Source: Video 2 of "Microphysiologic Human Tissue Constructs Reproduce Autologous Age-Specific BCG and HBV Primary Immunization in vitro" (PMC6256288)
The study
The authors build a small model of a human capillary wall, a confluent layer of umbilical vein endothelial cells grown on a human collagen cushion coated with fibronectin. Human newborn or adult blood monocytes are placed on top for 1.5 h, those that have not entered are washed off, and the construct is cultured in plasma with or without adjuvants or vaccines.

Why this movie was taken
To look at live, un-fixed cells within the construct after 18 h of culture. The focus is about 50 µm inside the construct. Greyscale transmitted-light images from an inverted microscope; no fluorescent marker or stain is mentioned. One panel, no printed clock or scale bar. Pictures were taken every 30 s for about 15 min and compressed to about 8 s; the file has more distinct frames (about 66) than this implies, so the time per frame is uncertain. Donor age, stimulation and magnification are not stated for this movie.

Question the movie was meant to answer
What do the monocytes inside the construct look like, and what, if anything, do they do over this period?

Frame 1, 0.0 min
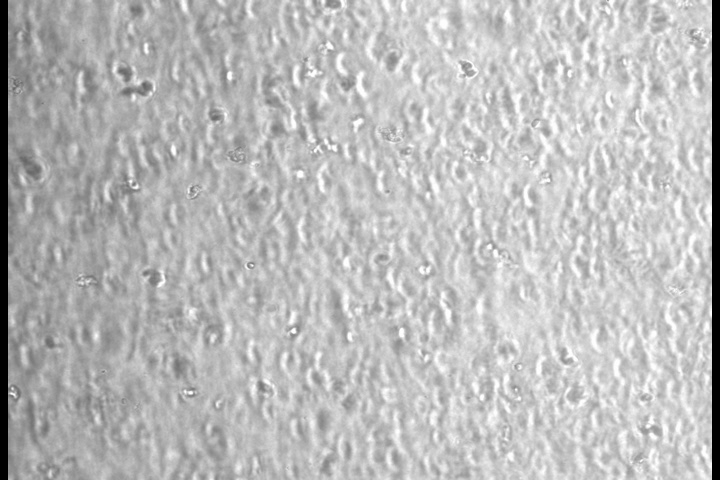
This construct rebuilds a capillary wall: endothelial cells form a confluent sheet over fibronectin-coated collagen, and blood monocytes have crossed it into the matrix below. In the body, monocytes roll on and adhere to endothelium through selectins and integrins, squeeze between its cells, then crawl through the tissue using actin-driven protrusions. In related culture models, some mature into macrophages that stay in the matrix, while others become dendritic-like cells that migrate back out across the endothelium, and vaccines or adjuvants can influence that maturation. The experiment asks what the entered cells look like after 18 h, and whether they move.

About 50 µm inside, scattered single cells and a few small groups lie in focus, presumably monocytes or their early derivatives; without a marker, identity rests on location and shape. They are already diverse: some are compact and rounded, while others are irregular and granular with ruffled-looking outlines, as in the spread cell in the upper part of the close-up. That shape suggests adhesion and perhaps active membrane, although a dying cell could also look granular. The dense curved texture behind them is probably the endothelial layer and other material out of focus. One frame cannot show motility, so later frames must separate crawling cells from stationary or dead ones.

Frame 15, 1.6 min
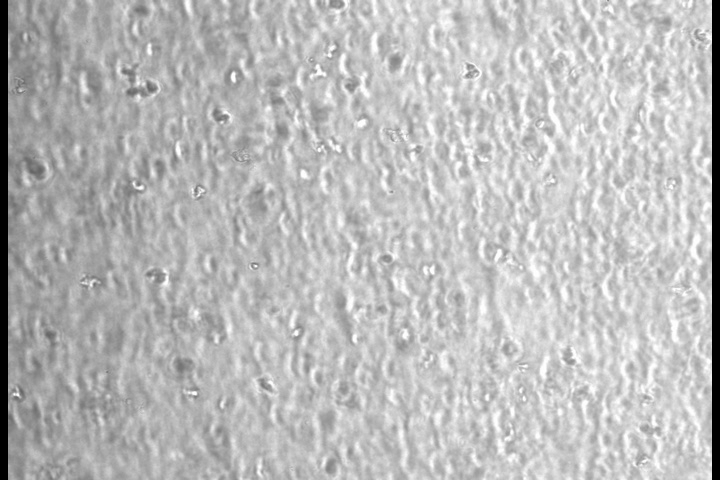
Most monocyte-derived cells hold their places in the matrix over this interval, but at least two already travel on their own. Nearly all in-focus bodies share one small rightward shift, so the construct or stage is drifting. Against that drift, a compact dark cell near the left edge, in the lower half, moves up and to the left by about two-thirds of a cell width. The small dark body beside the granular patch moves right, ahead of its neighbours, by about half a cell width. Drift cannot produce opposite movements, so slow crawling through the collagen is likely. In other work, human monocytes in dense collagen move at about 4 µm/min (PMC4848558), so displacement within a minute or two is plausible.

Outlines also change. The compact cell near the upper centre becomes more triangular, and the upper cell of the cluster at upper left turns angular and starts a thin process. Below the centre, a rounded cell draws out and slants. Actin-driven remodelling of the cell edge would do this. The background texture changes too, so a slight focus shift may add to it.

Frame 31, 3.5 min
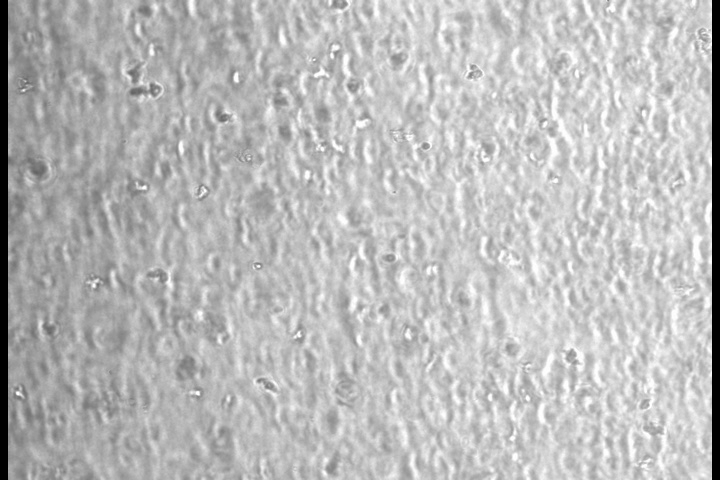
Several monocyte-derived cells now change shape on their own, which makes living, actin-driven remodelling more likely than it was in the last note. In the cluster at upper left, the upper cell lengthens its thin process away from its neighbours until about mid-interval, and the process is already shorter by the end. At the right, a rounded cell draws out into a slanted, elongated form within the first part of the interval and stays that way. The three-lobed cell near the upper centre barely changes over the same time, and a focus shift alone should not reshape cells so unevenly, unless they lie at different depths.

Most cell bodies move only with the shared drift, so they probably probe from adhesions to the collagen or from where its mesh holds them. The two travellers continue. The dark cell near the left edge goes on up and left by another half cell width, and the small body beside the granular patch moves a similar distance right and slightly up while sharpening into a dark round form. Keeping their separate courses over two intervals supports slow migration.

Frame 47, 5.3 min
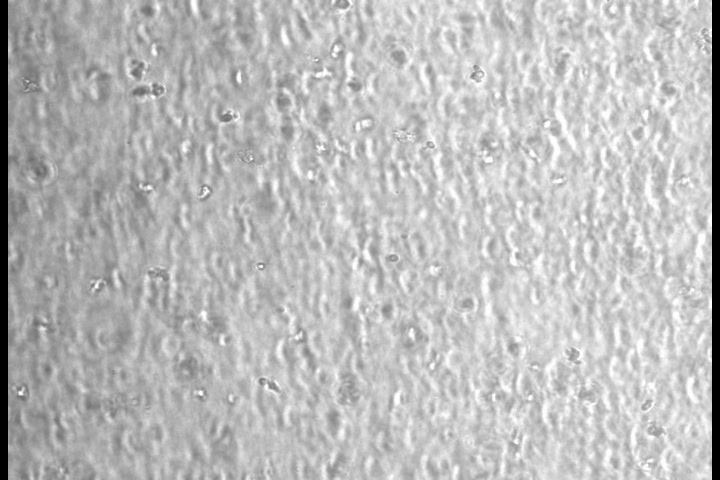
The monocyte-derived cells keep remodelling in place, while the left-edge cell goes on crawling and changes course. In the upper-left cluster, the angular cell pulls back its thin process, becomes rounder and lobed, and edges away from the pair below it. Extension followed by retraction fits living cells probing the collagen: actin polymerisation would push the edge out, and actomyosin contraction would draw it back where adhesion fails. In the upper part of the close-up, the bright irregular cell reshapes from a broad patch into an angular, hooked form.

The dark cell near the left edge becomes irregular and now moves mainly leftward, by more than half a cell width, while its neighbours drift the opposite way. Stage drift cannot explain that, so slow interstitial migration is probable, although the cell's patchy, blurred outline leaves some doubt about its exact edge.

Most other cell bodies hold their spacing. The small body beside the granular patch now moves largely with the drift, so it seems to pause. A small bright body at lower right, between a dark round cell and a granular one, starts to edge rightward ahead of the drift. Some cells sharpen while others fade, so a focus change still accounts for part of what we see.

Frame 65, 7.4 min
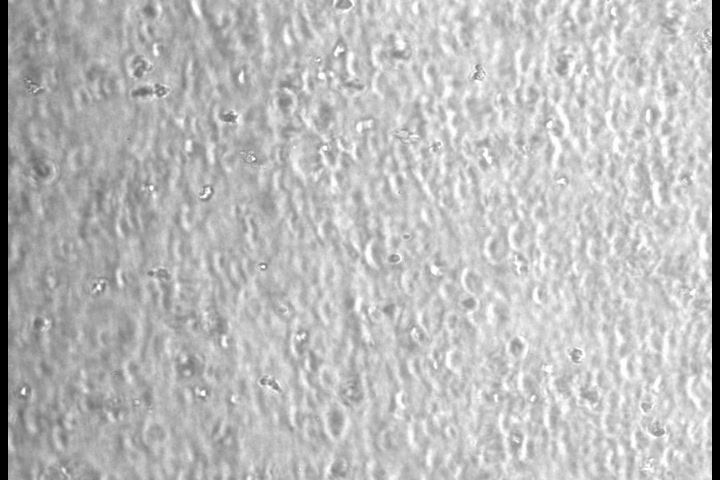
The monocyte-derived cells keep remodelling their edges, as expected of living cells held by the collagen while their actin cortex pushes out and contracts. In the lower part of the close-up, right of centre, a small bright cell changes from an indistinct outline to an angular one, which it keeps. In the lower right of the full field, the irregular granular cell becomes compact and rounder, perhaps by drawing in its edge.

The small bright body beside that granular cell now shows what looks like a crawling cycle: it stretches rightward into a thin streak around mid-interval, and its bright mass then lies almost a cell width further along. Extension at the front followed by contraction of the body would explain this, although it crosses a bright patch of background while stretched, so its outline is briefly uncertain. The crawler near the left edge moves about half a cell width further left, then rounds up and stays put, so it may be pausing. The small body beside the granular patch again moves away from it, slowly. Several cells sharpen as others fade, so focus still limits these readings.

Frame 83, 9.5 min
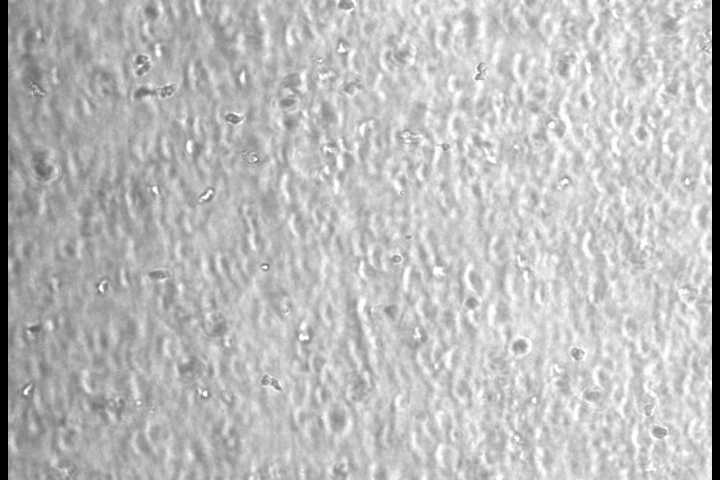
Several monocyte-derived cells now move independently of the construct's drift, so slow interstitial migration is well supported. The crawler near the left edge holds its place at first, then from mid-interval shifts left and slightly downward against the drift as it changes from rounded to angular, ending its pause. The small body beside the granular patch moves gradually rightward, about four times as far as its neighbours drift, and darkens. The upper cell of the upper-left cluster moves up by nearly half a cell width, away from the pair below it, and within that pair the right-hand cell edges away. These differing directions argue against shared gel movement; actin-driven protrusion with contraction of the cell body would explain them. No common direction is evident.

Others remodel in place. Left of centre, a compact cell draws out into a slanted, elongated form, while the irregular cell below it smooths into an oval. At lower right, the small bright body reshapes and advances a little further toward the granular cell. The dark round cell nearby gains contrast while its neighbour stays sharp, so it may be shifting in depth, or focus may have changed slightly.

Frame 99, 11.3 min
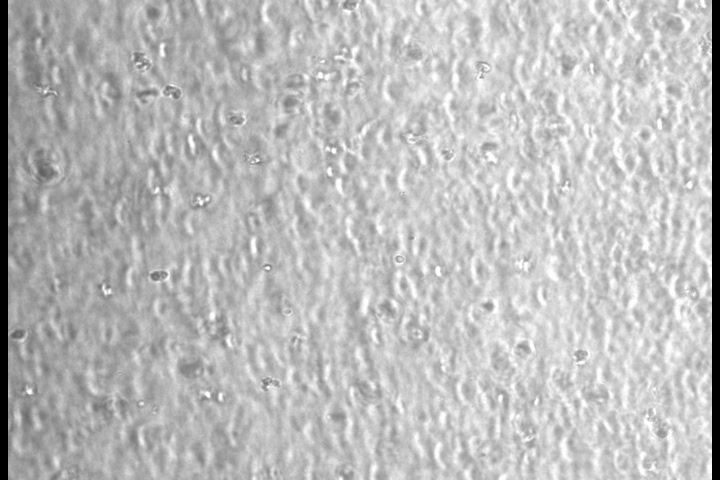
The left-edge monocyte-derived cell keeps crawling, moving more than a cell width further left while its neighbours drift the other way, and it rounds into a compact, sharp-edged body. Other cells now crawl in two visible stages. A blurred round cell right of centre, still until now, first stretches rightward and then rounds up about a cell width further on. The slanted cell left of centre likewise stretches down and left before its body shifts that way and breaks into lobes. In other work, monocytes squeezing through dense collagen use blunt lobes driven by actomyosin contraction (PMC4848558), and a similar mode is possible here.

At lower right, the small bright body advances toward the granular cell and appears against its lower edge by the end. The small body beside the granular patch stops moving right and turns downward. The movers share no direction, which is compatible with undirected search.

Many cells, the background texture and the drift itself all jump together in the last step, while sharpness stays the same. A pause in recording probably explains this better than refocusing, so the burst should not be read as a coordinated response.

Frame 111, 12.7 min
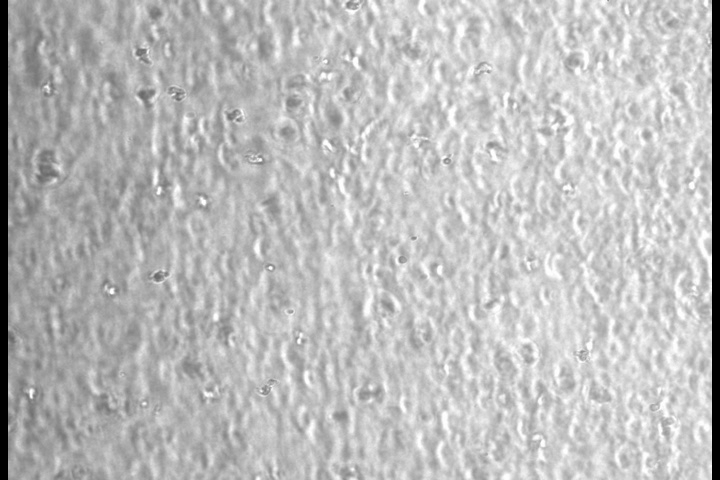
A small bright body, apparently a separate motile cell or cell fragment, now creeps around the granular cell at lower right. It hugs that cell's lower edge at first, then its right side, and ends at the top while the granular body holds still. It could be mistaken for a process of the granular cell that changes direction, but it approached from the lower left before touching, so a passing neighbour is more likely. Contact guidance along the other cell's surface or along collagen beside it might steer it.

The left-edge cell keeps crawling until the field edge partly cuts it off, while its neighbours drift the other way. The small body beside the granular patch continues downward and becomes compact and dark, so its migration is better supported. The blurred round cell right of centre flattens and moves only with the drift, so it has paused. The dark round cell near the granular one becomes two-lobed and shifts down by about half a cell width, a new mover.

Elsewhere, the compact oval left of centre becomes angular, an upper-left cell turns from flat to wedge-shaped, and a compact cell toward the lower right corner branches. Such uneven change makes focus alone unlikely.

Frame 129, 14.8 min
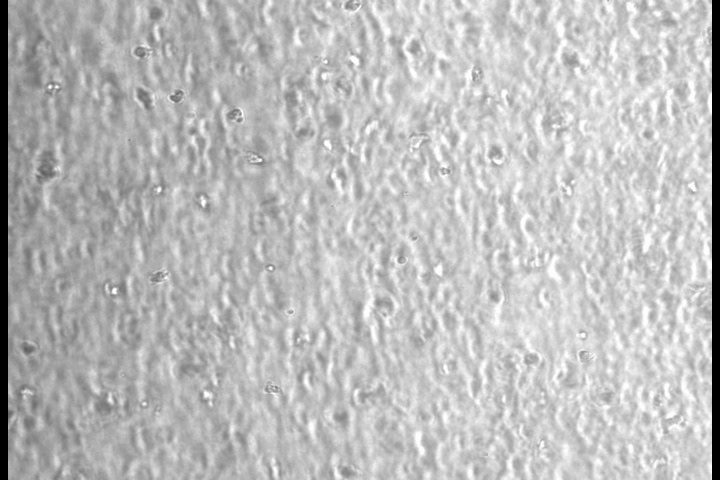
The small bright body parts from the granular cell near the right side early in the interval, moves a short way beyond it, then turns back left and comes to rest above it. It changes between a single and a double spot, while the granular cell rounds up in place. Because it arrived as a separate body, it has probably crawled past, and the granular cell need not have lost any material.

The left-edge crawler turns round. Still partly cut off by the field edge at first, it comes back fully into view and moves more than a cell width right and downward, becoming angular. A part of it stays visible throughout, so it is the same cell reversing. The small body beside the granular patch continues downward. The blurred round cell right of centre moves again, now upward, and the dark round cell near the granular one shifts a little further down. Small in-focus neighbours barely shift, so drift explains none of this.

Other cells remodel: the hooked cell at upper right contracts to a compact oval, a wedge-shaped upper-left cell elongates, and the branched cell toward the lower right corner extends an arm. Thus many cells probe locally while several crawl, without a shared direction.

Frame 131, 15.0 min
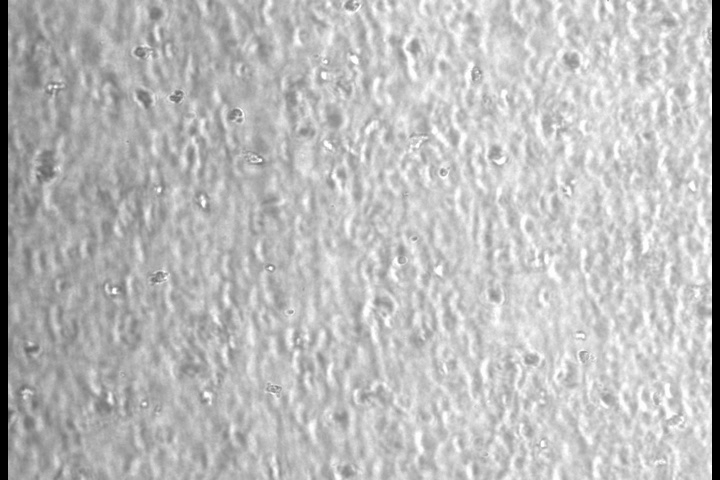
The monocyte-derived cells show no new behaviour in this single short step, which continues local shape change with little travel. The crawler that turned back at the left edge advances slightly further right while nearby cells hold still, consistent with continued active migration. The small ring-shaped body beside the granular patch shifts again, but by an amount close to the step-to-step jitter.

Above the granular cell at lower right, the separate bright body is double-lobed again without moving. It is still changing form, as a living cell or motile fragment would, although a small change of focus or orientation could do the same. It remains apart from the granular cell.

The movie as a whole supports living cells in the matrix after 18 h: nearly all change shape, several crawl by a cell width or more without a common direction, and the rest stay near their positions. Without markers, it cannot show whether they are becoming macrophages or dendritic cells, and it captures no clear exit across the endothelium.

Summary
The construct mimics a capillary wall: monocytes cross the endothelium into collagen, where they adhere, probe and may later mature. After 18 h, the presumed monocyte-derived cells are scattered through the matrix, some rounded and some irregular (0.0 min). Nearly all change outline. One upper-left cell pushes out a process, longest at about 2.5 min and withdrawn by 5.3 min, and a cell left of centre becomes elongated, then lobed, then compact (9.5–12.7 min). Actin-driven extension and actomyosin contraction would explain this.

Once the construct's drift is allowed for, several cells travel, at least eight of them by about a cell width or more, while others stay put. The left-edge cell crawls from the first minutes, reaches the field edge at about 12.7 min and then turns back. The small ring-shaped body moves right until about 10 min, then downward. A small bright body at lower right travels furthest, about six cell widths, skirting a stationary granular cell (11.3–12.7 min). The movers share no direction. Times are approximate, and recording probably paused just before the 11.3 min frame, so rates before and after should not be compared.

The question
The movie answers the question partly. The cells are mostly compact, with lobed, angular or granular outlines and occasional short processes (0.0, 3.5 and 9.5 min). They are active: most reshape, and several crawl slowly. The left-edge cell (0.0–11 min), the ring-shaped body and the bright body give the best evidence, because small in-focus neighbours move only with the drift. The lobed shapes resemble those of monocytes moving through dense collagen in other work (PMC4848558).

Without markers, the movie cannot confirm that every body is a monocyte, or identify macrophages or dendritic cells. A single plane cannot show exit across the endothelium. Donor age, stimulation and scale are unstated, so treatment effects and speeds cannot be judged.

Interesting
1. Neighbouring upper-left cells separate: a close group at 0.0 min is three distinct cells by 12.7 min, the upper one having moved more than a cell width away. They could be breaking contacts, repelling one another or simply wandering. I am confident of the separation, but not of its cause. Labelled-nucleus tracking in 3D, with integrin or adhesion blockade, would test this.

2. Crawlers turn: the ring-shaped body changes course, and the left-edge cell reverses at the field edge, partly visible throughout. This could be undirected search or deflection by collagen fibres. Confidence is good for both turns, but the ring-shaped body is small and may not be a monocyte. Imaging labelled cells and fibres together, with and without a chemokine gradient, would distinguish these.

3. One small bright body approaches the granular cell at lower right, creeps around its edge and moves off (9.5–14.8 min). It could be a small leukocyte being guided by another cell's surface, a deliberate contact between cells, or chance passage along the same fibres. Confidence is moderate, because it crosses a bright background patch at about 6 min and the recording gap falls as it makes contact; a process of the granular cell that was pinched off is less likely. Membrane dyes of two colours and shorter intervals would help.

